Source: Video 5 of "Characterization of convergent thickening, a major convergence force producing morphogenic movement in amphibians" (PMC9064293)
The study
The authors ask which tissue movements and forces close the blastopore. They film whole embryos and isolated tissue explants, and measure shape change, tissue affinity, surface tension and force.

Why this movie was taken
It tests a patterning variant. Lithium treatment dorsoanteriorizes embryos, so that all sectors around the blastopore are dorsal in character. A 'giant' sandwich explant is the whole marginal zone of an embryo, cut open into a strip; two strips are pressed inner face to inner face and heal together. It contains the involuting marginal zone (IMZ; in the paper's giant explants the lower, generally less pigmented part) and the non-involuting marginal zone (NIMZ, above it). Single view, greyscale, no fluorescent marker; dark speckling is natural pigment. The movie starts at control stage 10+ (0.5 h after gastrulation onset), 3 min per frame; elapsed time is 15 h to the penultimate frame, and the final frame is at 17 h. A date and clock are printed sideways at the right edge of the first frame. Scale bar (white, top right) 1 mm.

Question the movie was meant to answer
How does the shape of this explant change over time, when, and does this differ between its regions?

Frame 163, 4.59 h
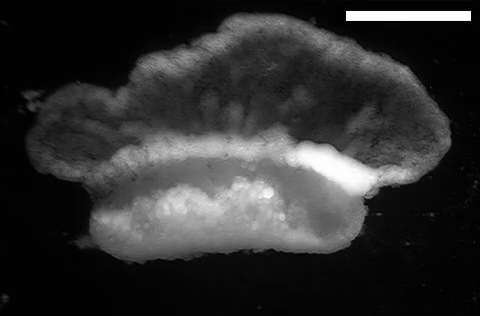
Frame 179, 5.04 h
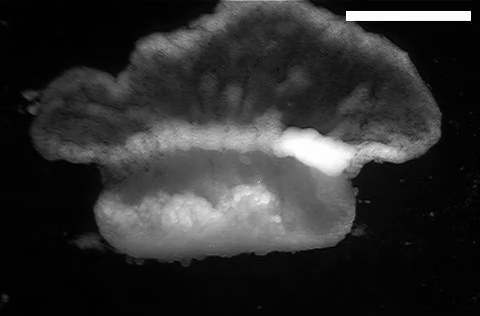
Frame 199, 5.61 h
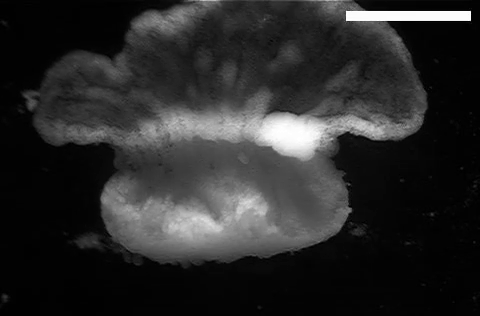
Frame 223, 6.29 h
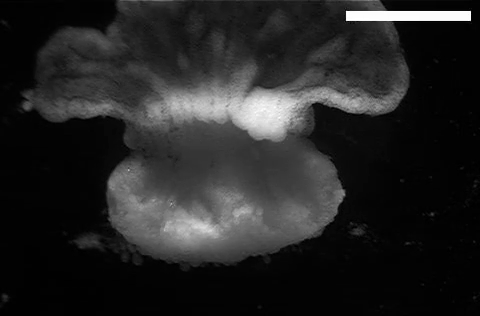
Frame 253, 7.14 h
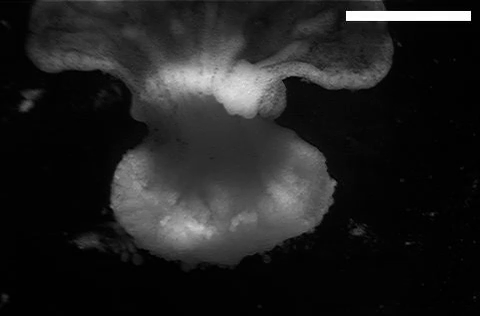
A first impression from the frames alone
The narrowest point moves from the IMZ-NIMZ boundary toward the vegetal bulb. Frames: the waist first forms beneath the NIMZ (4.6-6.3 h), then lies just below the ridge (7.1 h), then at the stalk base beside the bulb (9.8 h). Established knowledge: in normal dorsal IMZ, mediolateral intercalation is described as starting in prospective anterior (vegetal) tissue and progressing posteriorly. Inference: the visible neck advances in the opposite sense. Convergence may start everywhere together in uniformly dorsal tissue, progress may be reversed, or the thick ridge may merely hide equally strong convergence above. Confidence: moving waist fairly high, reversed progression low.

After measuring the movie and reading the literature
Neck stays put while the ridge recedes
In one lithium-treated frog marginal-zone explant the neck seems to slide toward the rounded lower end, but natural surface marks show that mainly the bright ridge above moves away as stalk lengthens between them, which the paper already describes as the ridge feeding the extending tissue.

What cannot be tested comes first. There is one lithium explant, deep cells are not visible, and convergence was not timed row by row. The order of intercalation is therefore inferred.

The explant thickens into a bright ridge, or collar, in the animal part of its involuting marginal zone. A neck then forms below the collar, above a broad vegetal bulb. The first reader saw the neck move from the collar toward the bulb and suggested that convergence might run from animal to vegetal.

The neck does separate from the collar: the gap grows from about 30 px (240 µm) near 6 h to about 60 px by 8.6 h. But its distance from the vegetal tip also grows, from 114 to 184 px. The answer depends on the reference, so I followed tissue marks. From 5.3 to 7.8 h, 2 of 2 pigment marks pass from slightly animal to vegetal of the left notch, by 13 and 46 px: in tissue, the neck holds still or moves animally. A bump on the collar edge meanwhile separates from the doublet at the neck, 21 to 98 px between 5.95 and 9.0 h, while fixed debris does not move. So the collar recedes as tissue between lengthens.

Evidence on the other side is smaller but real. From 7.8 to 9.8 h, 3 of 3 marks shift animally relative to the left notch, the doublet by 10-13 px. This would be a true creep of the neck toward the bulb. It depends on threshold, is seen on one edge, and is absent when the neck is defined by the shortest chord. After 7.5 h lengthening is on the collar side of the doublet, while spacing below it is steady; that does not by itself separate the models.

At 9.8 h the stalk tapers from 84 px near the collar to 58 px beside the bulb, and by 12 h it is nearly uniform. This is what vegetal-first convergence would leave, but it is not proof; collar and neck narrow at comparable rates from 7.8 to 8.6 h while the bulb hardly does.

In 0 of 4 other movies did the constriction leave the IMZ-NIMZ boundary (measured in Video 24).

The source caption for this explant says a thickened mass remains in the more animal IMZ and feeds the converging and extending tissue. Its text says the transition proceeds animally and pulls cells from the collar's lower edge; the 2018 paper says the same of normal giants. The moving waist is therefore mostly a receding collar, already explained in outline; reversed progression is not supported.

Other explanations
1. Reversed (animal-to-vegetal) progression of convergence: about 5%. For: waist-ridge gap grows; late left-notch creep in 3 of 3 marks; lengthening after 7.5 h is on the collar side of the doublet. Against: 2 of 2 marks go the other way from 5.3 to 7.8 h, when most narrowing occurs; the stalk is narrowest at its vegetal end. The needed test, deep-cell tracks in several rows, cannot be run here.

2. Simultaneous convergence through the upper IMZ, neck placed only by the thick collar above and the bulb below: about 30% as the alternative to vegetal-first. For: from 7.8 to 8.6 h the collar band narrows 122 to 96 px and the waist 102 to 74 px, comparable, against 216 to 208 px for the bulb. Against: taper at 9.8 h. Earlier collar widths are unreliable because the NIMZ lobes merge with them.

3. Measurement artefact as sole cause: under 5% for the growing ridge gap (independent bump track), but about 50% for the late 10-13 px creep, which is within the uncertainty from shadow, stalk tilt and waist definition.

4. Late recruitment of bulb-rim tissue into the stalk: about 40% as a minor addition. Seen on the left edge only.

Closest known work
PMC9064293 (source; passages opened): same explant and same collar-feeds-stalk mechanism; what is left is only the waist position and tissue marks measured here. PMC5896886 (Shook 2018; passages opened): normal giants in which convergent thickening feeds cells into an anterior-to-posterior progression of intercalation; the passages returned for my lithium search terms describe no lithium explant. PMC8553573 (abstract only): head versus trunk mesoderm behaviours. PMC5971218 (abstract only): LiCl transcriptomes, no morphogenesis of a neck. Shih and Keller 1992 and Kao and Elinson 1988 are cited by the source and were not opened.

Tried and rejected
Dense optical flow gave about 53 px of false drift over static debris and failed in the smooth grey stalk; not used. NCC speck tracks drifted after about frame 290, so late doublet and speck positions were hand-read from enlarged crops. The hull-based notch finder locked onto the bulb; only its width profiles are kept. Shortest-chord waist before about frame 211 in a check locked onto the NIMZ top; replaced by a bounded search, which itself jumps at 299-307. The ridge-edge detector is unsteady after 8.3 h (59 then 63), so ridge-to-doublet distance appears flat from 7.8 to 8.7 h with it; a tracked collar bump replaced it and shows continued separation. The width script for Video 7 crashed; that movie is judged by eye.

